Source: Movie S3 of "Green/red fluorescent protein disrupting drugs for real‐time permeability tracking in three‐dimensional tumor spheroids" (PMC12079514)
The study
The authors grow 3D tumour spheroids from cancer cell lines that express fluorescent proteins, add small-molecule anticancer drugs, and use automated live fluorescence microscopy to study how drugs move into and act on the spheroids.

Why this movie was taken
It is one of a set comparing three covalent EGFR inhibitors in the same spheroid model; this one is afatinib. The spheroid is made of Cal33 cells (human head and neck squamous cell carcinoma) expressing eGFP (green) throughout. According to the text, about 2000 cells were seeded per ultra-low attachment round-bottom well and grown for 96 h, then drug was added at 0.03 mg/mL and the live spheroid imaged for 5 h. Single panel, GFP channel only, no brightfield and no untreated control in view. LionHeart FX widefield microscope. Printed clock runs 0:00:00 to 5:00:00 (h:min:s), 21 frames, so about 15 min apart if evenly spaced. Scale bar 1000 µm.

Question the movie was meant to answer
How, if at all, does the GFP signal of the spheroid behave over time and across its area during afatinib exposure?

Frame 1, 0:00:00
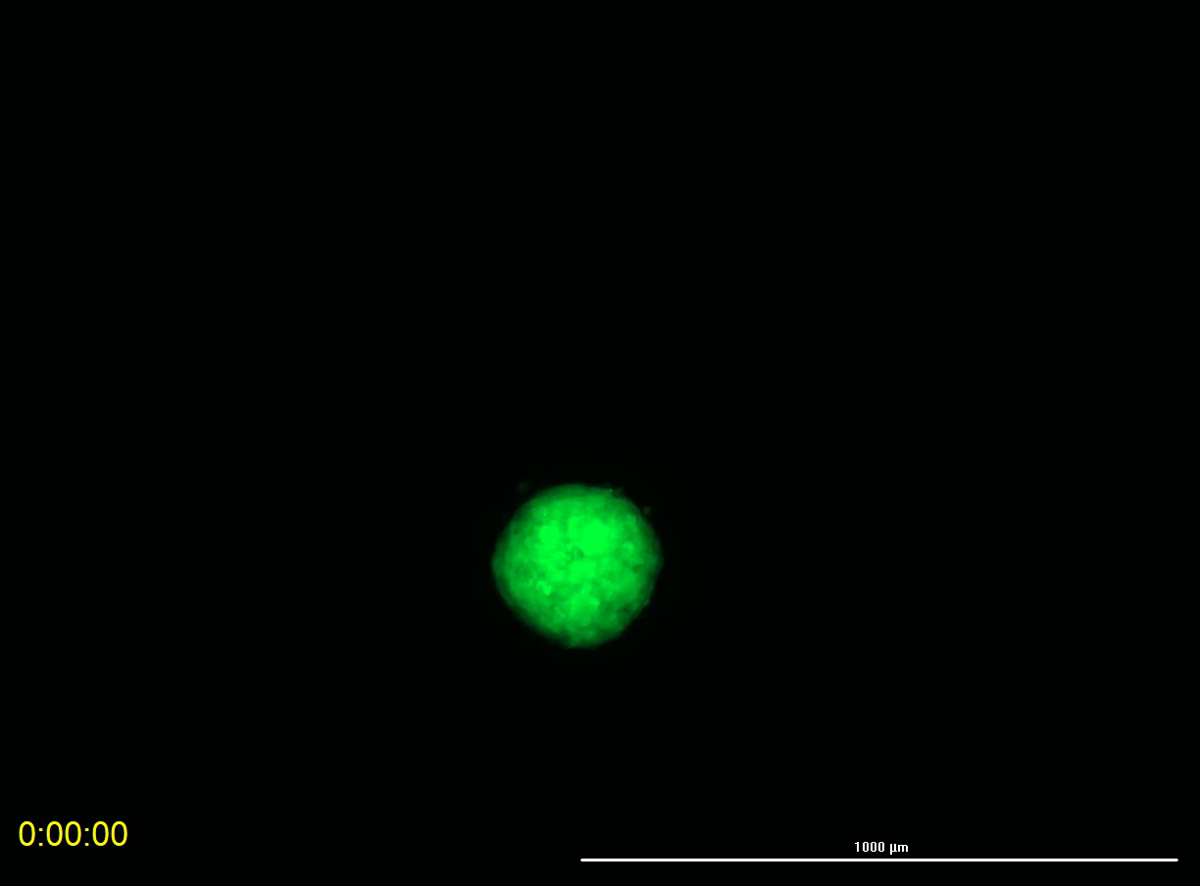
Cal33 carcinoma cells have packed themselves into a compact, nearly round spheroid about 280 µm across, held together, as in other epithelial spheroids, probably by cadherin junctions and matrix the cells secrete. Each cell makes eGFP, so the signal reports how much folded fluorophore the cells hold: it depends on continued synthesis, an intact membrane that keeps the protein inside, and a pH that is not too acidic. It does not report EGFR activity directly.

Afatinib covalently binds a cysteine in the kinase pocket of EGFR and its relatives HER2 and HER4, shutting off growth and survival signalling. The dose here, roughly 60 µM, is far above the nanomolar levels that block the kinase in biochemical assays, so off-target toxicity is possible. Drug must enter from the medium through the outer cells, so the test is whether GFP is lost, and whether loss starts at the rim.

At the start the spheroid looks intact: eGFP fills it in a cell-scale mosaic, probably from uneven expression and packing, with only a few dim cells or fragments at its edge. The bright middle gives no hint of a GFP-depleted core, but widefield light sums through the thickest part, so the dimmer rim is not yet evidence of drug action.

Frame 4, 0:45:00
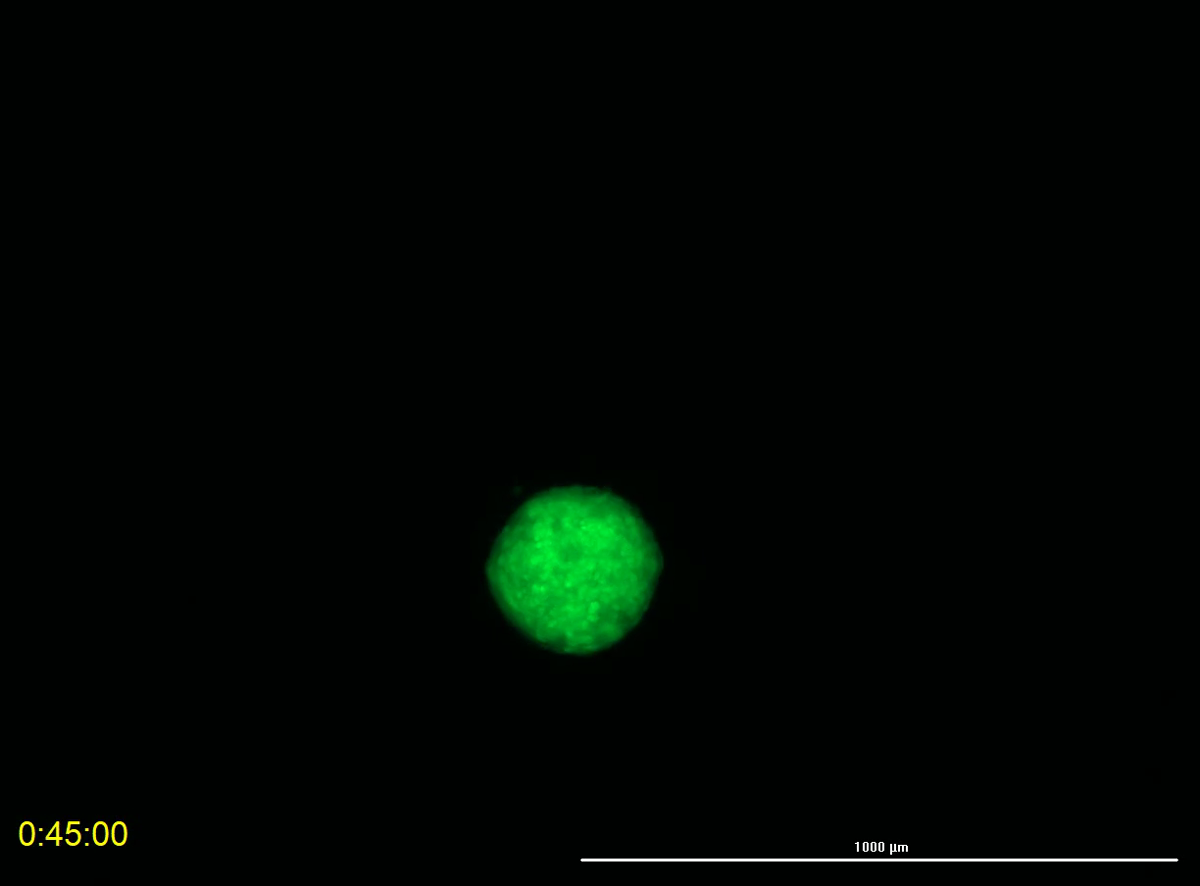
The spheroid makes one early adjustment and then nearly settles. Within the first 15 minutes it widens from about 280 to just over 300 µm. The large bright clusters of the middle dim while the rim brightens by about a quarter, so the total eGFP signal hardly changes: the same protein is spread differently. By 45 minutes the spheroid has drawn back to just under 300 µm and the middle is slightly brighter again, although the total is about 6% lower than at 15 minutes.

This is unlikely to be an afatinib effect. The companion neratinib and osimertinib spheroids widen by 7–10% over the same 15 minutes, and this spheroid's own transmitted-light outline widens too. The spheroid probably settles, flattens or swells slightly after drug and medium are added; a focus change could add to the brightness shift, and the brightest clusters were off scale at the start. Halted eGFP synthesis would be too slow: eGFP fluorescence does not fall in cells given a synthesis blocker for 2 hours (PMC545601).

The outline stays smooth and the cells stay packed, with no inward-moving front of eGFP loss. A faint dim patch near the middle is too weak to call a dying core. So 45 minutes of afatinib has caused no visible widespread lysis.

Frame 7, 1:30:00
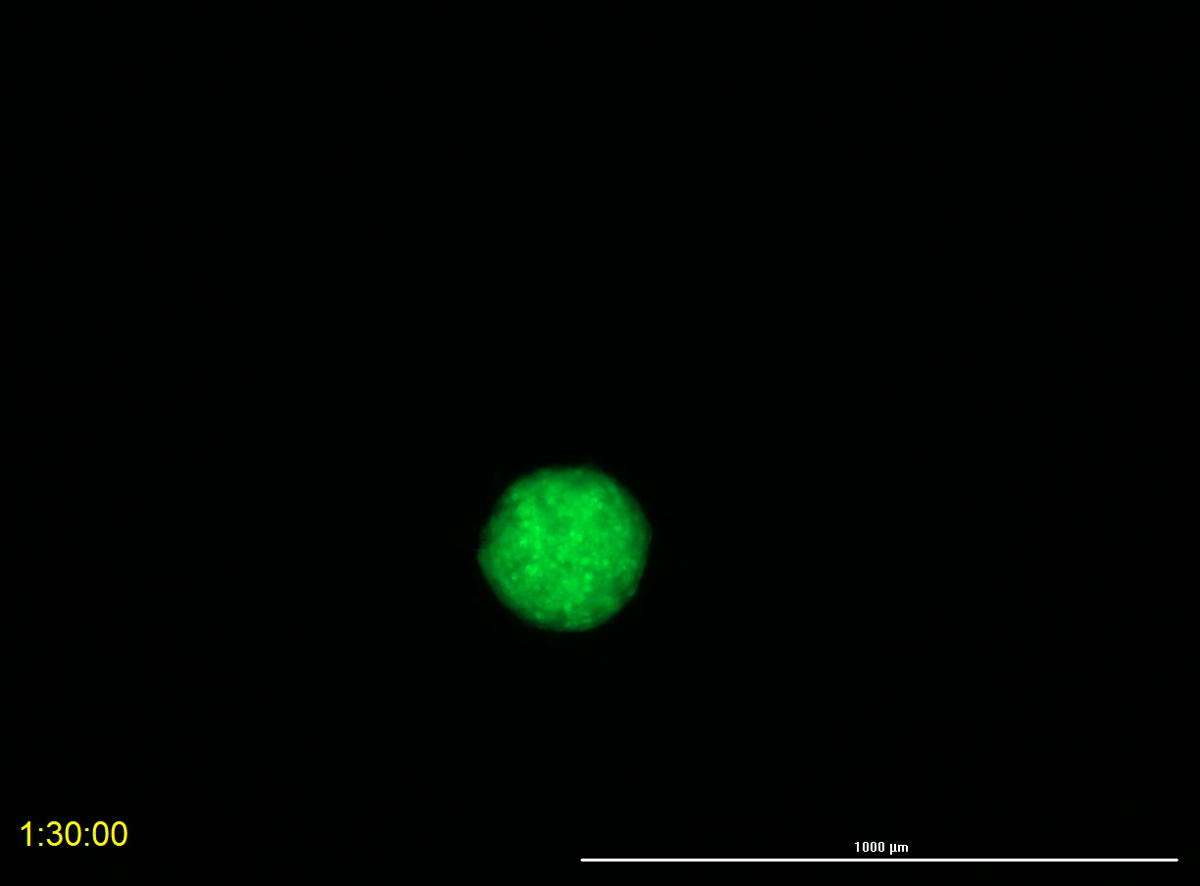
The spheroid stays intact, but its cells begin to show up one by one: from about 1:15, small round eGFP-bright spots stand out from a slightly dimmer mosaic, both in the middle and toward the edge. The spheroid narrows by only about 2%, to roughly 290 µm, too little to call real shrinkage.

Some cells may be rounding up, as stressed epithelial cells do when they loosen their grip on neighbours; that would concentrate eGFP into compact bodies. If so, their membranes still hold the protein, since lysed cells would go dark. A small change in focal depth could also sharpen such spots, so rounding remains a guess.

Recognisable clusters, such as a bright pair in the lower middle, keep their neighbours, so the cells are not mixing or dispersing. The dim patch near the middle does not grow, which weakens the idea of a dying core, and no front of eGFP loss advances from the rim. EGFR may already be blocked, but this reporter cannot show that.

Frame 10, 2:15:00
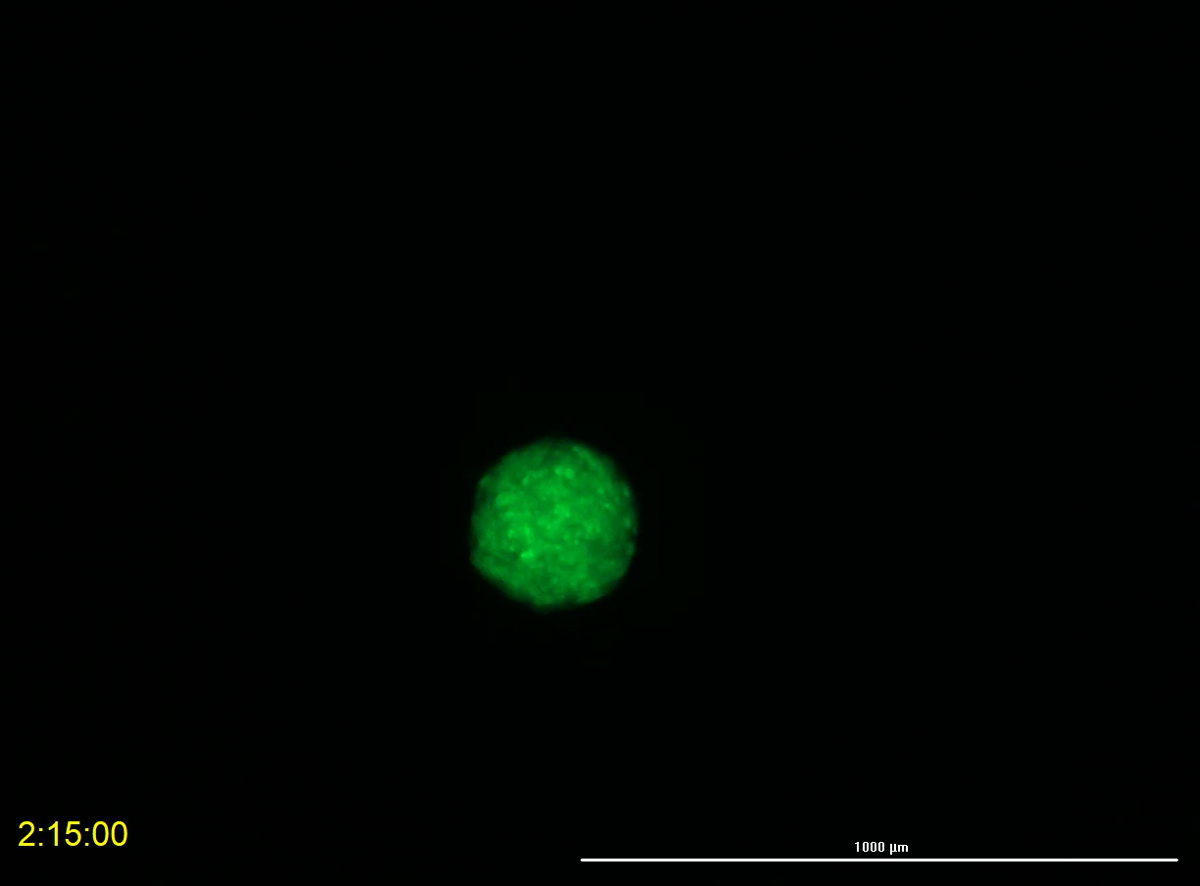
The spheroid now starts to lose eGFP across its whole area, and faster at each step: about 3% by 1:45, a further 6% by 2:00 and 9% more by 2:15, so roughly 18% over this interval. Stopped synthesis alone should cost little eGFP in 45 minutes. Leakier membranes or a more acidic cytosol are more likely; bleaching at each exposure should give a steady loss rather than an accelerating one.

The body does not shrink as it dims. By 2:15 it begins to widen slightly, from about 282 to 289 µm in the transmitted-light view of this same spheroid. Cells whose membranes are failing often take up water, so early swelling is possible, but that alone would only spread the signal, and the total falls.

The middle dims as fast as the rim, so the drug is not visibly silencing cells layer by layer from outside. In the companion neratinib spheroid, imaged the same way, the rim darkens well before the middle, so such a front would show here if it were as strong. Darker gaps do open among the peripheral cells and the outline becomes slightly uneven.

The unattached spheroid drifts by about 30 µm between 2:00 and 2:15 and seems to turn a little, so some of the new pattern, with broader bright patches in place of many small round spots, is probably a different face coming into view. It neither supports nor rules out the earlier guess of cell rounding.

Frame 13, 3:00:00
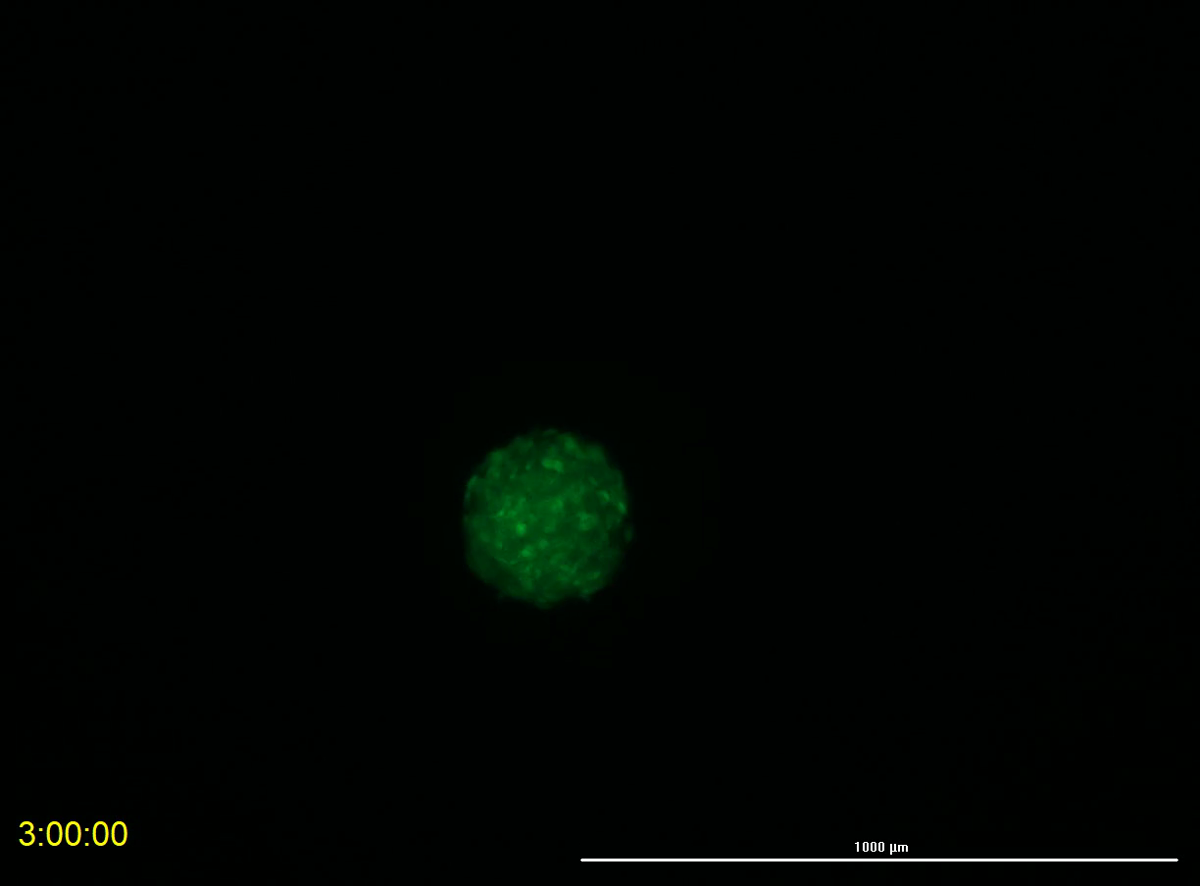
The spheroid now loses eGFP quickly but unevenly, cell by cell. Signal falls by 16–23% at each 15-minute step, to about half of its early level at 2:45 and about 40% by 3:00. Most cells fade into a dim background, while a scattered minority, including a pair near the upper edge, dim less and stand out. Individual cells remain resolved, so defocus cannot readily explain this loss; bleaching alone should not speed up or spare neighbours so unequally.

Many cells are probably becoming leaky, letting the 27 kDa eGFP escape and dilute into the medium. In A549 lung carcinoma cells, GFP is lost when the membrane is damaged but largely kept through earlier apoptosis (PMC6100089). Acidification of the cytosol could add to it. At this dose, off-target membrane or mitochondrial injury is plausible, but EGFR dependence is not tested. The brighter cells may be more resistant, or simply started with more eGFP.

The middle and rim dim to the same fraction, without an inward front. Meanwhile the body widens to about 297 µm, some 5% more than at 1:45, which would fit cells swelling as their membranes fail, or a slight flattening of the whole spheroid. Its lower margin grows ragged and dark gaps widen between peripheral cells, yet in transmitted light the body continues unbroken across these gaps, so they are probably dark cells still in place.

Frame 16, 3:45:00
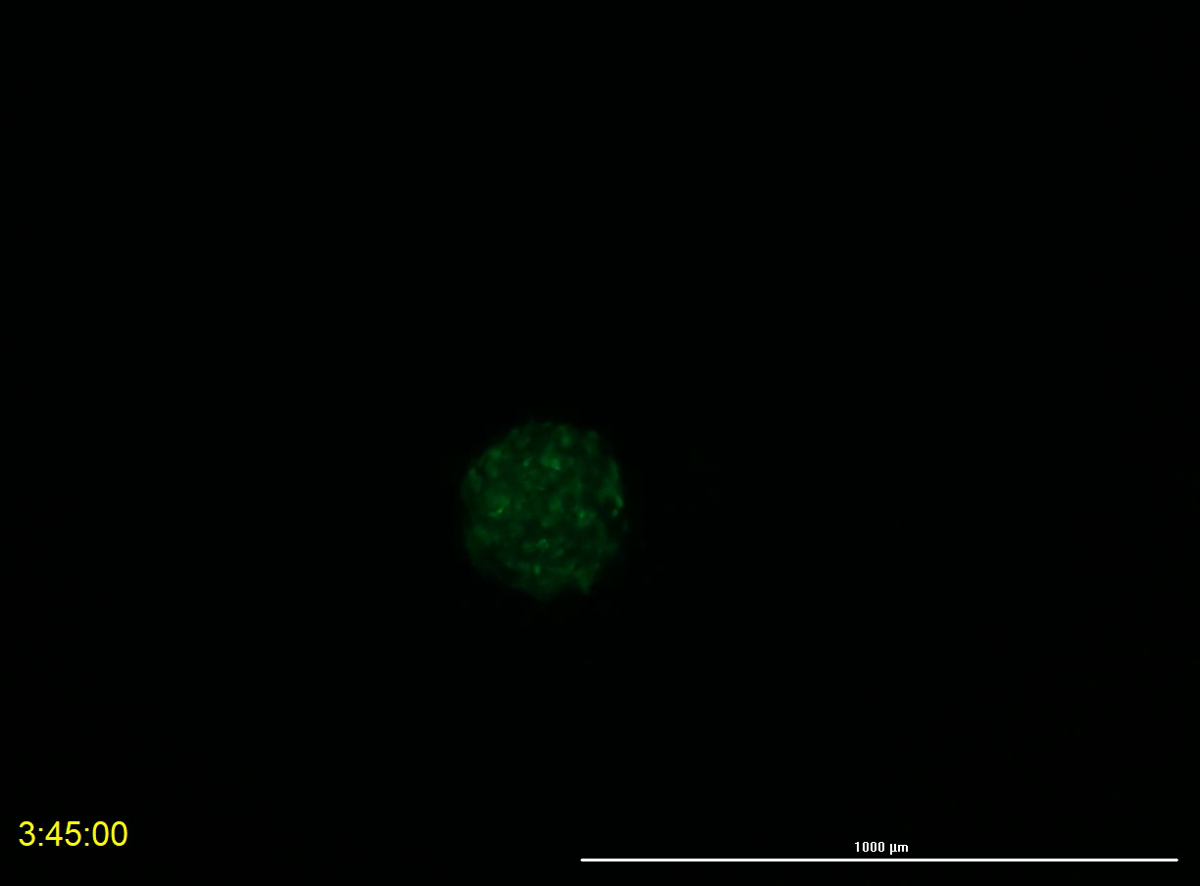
The spheroid keeps losing eGFP one cell at a time as the light from its deeper cells sinks. The diffuse glow over the middle, much of it from below the visible surface, fades by about a fifth to a quarter at each step to 3:15 and 3:30, then somewhat more slowly to 3:45, when only about a fifth of the early signal is left. The middle has fallen in step with the rim since the loss began, so drug or its toxic effect has probably reached deep cells at about the same time as outer ones.

Single cells differ in timing. The brightest round cell, left of centre, fades almost to its neighbours' level within 15 minutes, whereas a thin elongated cell nearby and the pair near the upper edge persist. Starting with more eGFP therefore does not ensure a cell stays bright. Such abrupt single-cell loss fits membrane failure better than halted synthesis, though acidification or movement out of focus is possible.

The body stays about 295 µm across. Dark gaps widen beside a still-bright rim cell, but transmitted light shows the body unbroken there, so these are probably dark, leaky cells held in place by adhesion and matrix. At the lower margin a small eGFP-filled tag sticks out; in transmitted light its end is a refractile round body about 12 µm wide, either one loosening cell or a large membrane bleb.

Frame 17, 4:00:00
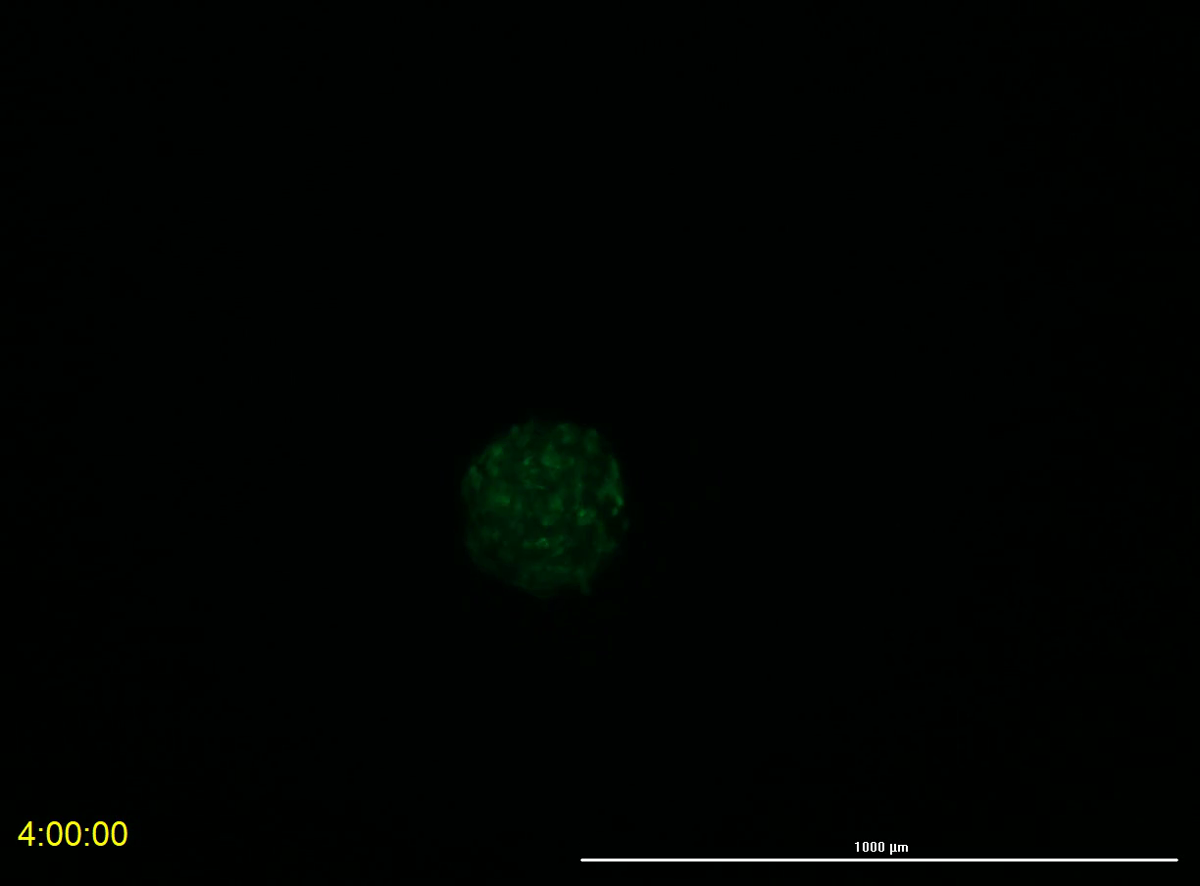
Cells that had held out longest now start to lose their eGFP, so their earlier persistence looks more like delay than resistance. The thin elongated cell left of centre loses its bright streak within these 15 minutes, leaving only a diffuse patch. A compact round cell near the lower margin disappears into the background, and the pair near the upper edge dims. Yet a cluster in the lower middle and a cell right of centre keep most of their signal. Neighbours sharing much the same drug exposure therefore still differ, perhaps in how long each can maintain its membrane or internal pH.

The lower flank, including its protruding tag, dims more than the upper half. With the middle fading too, this is regional unevenness rather than a front moving in from the rim; a slight tilt or focus change could contribute.

The spheroid neither shrinks nor breaks apart, and the dark gaps beside the bright rim cell barely change. Its cells are losing fluorescence faster than the body is losing its structure.

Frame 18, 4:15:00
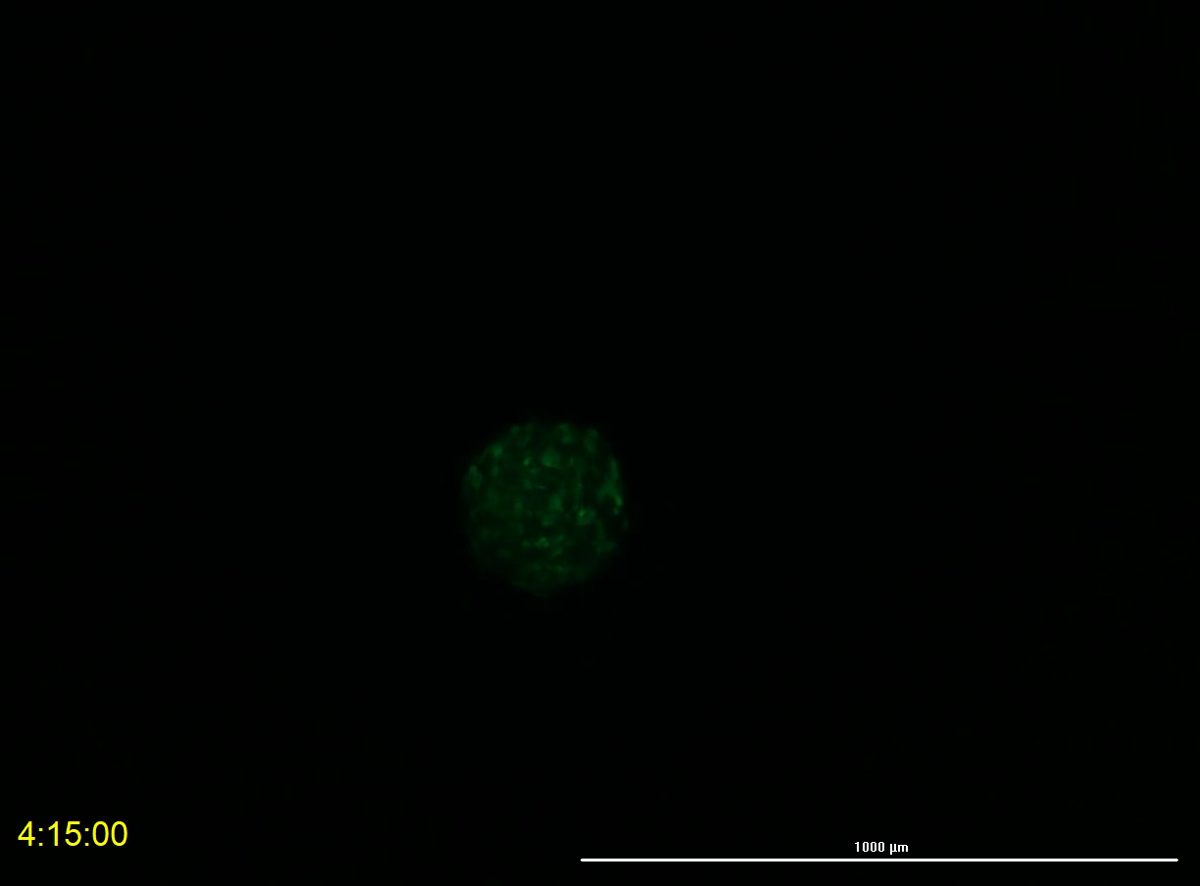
The spheroid keeps losing eGFP by small, local steps, now mostly finishing off cells that were already fading. The elongated cell left of centre had declined slowly at each time point; its remaining patch now drops by more than 40% in 15 minutes and sinks almost into the background, and the left flank around it dims too. A slow fade followed by a sudden drop would fit a cell that leaks or acidifies gradually and then loses its membrane barrier, though neither is measured here.

The eGFP-filled tag on the lower margin disappears. In transmitted light the refractile round body at its end had enlarged by 4:00 and is also gone at 4:15, while similar bodies beside it stay. So this was not a cell merely going dark in place: a bleb burst or was drawn back, or a loosened cell came away.

The cell right of centre and the bright rim cell hold their signal best, losing only about 5%, while the lower-middle cluster dims by about 12%. These cells keep their positions and the gaps beside the rim cell do not widen. The body stays about 295 µm across, although its faint lower margin makes the lit area look a little smaller, so fluorescence loss still outpaces any breakdown of structure.

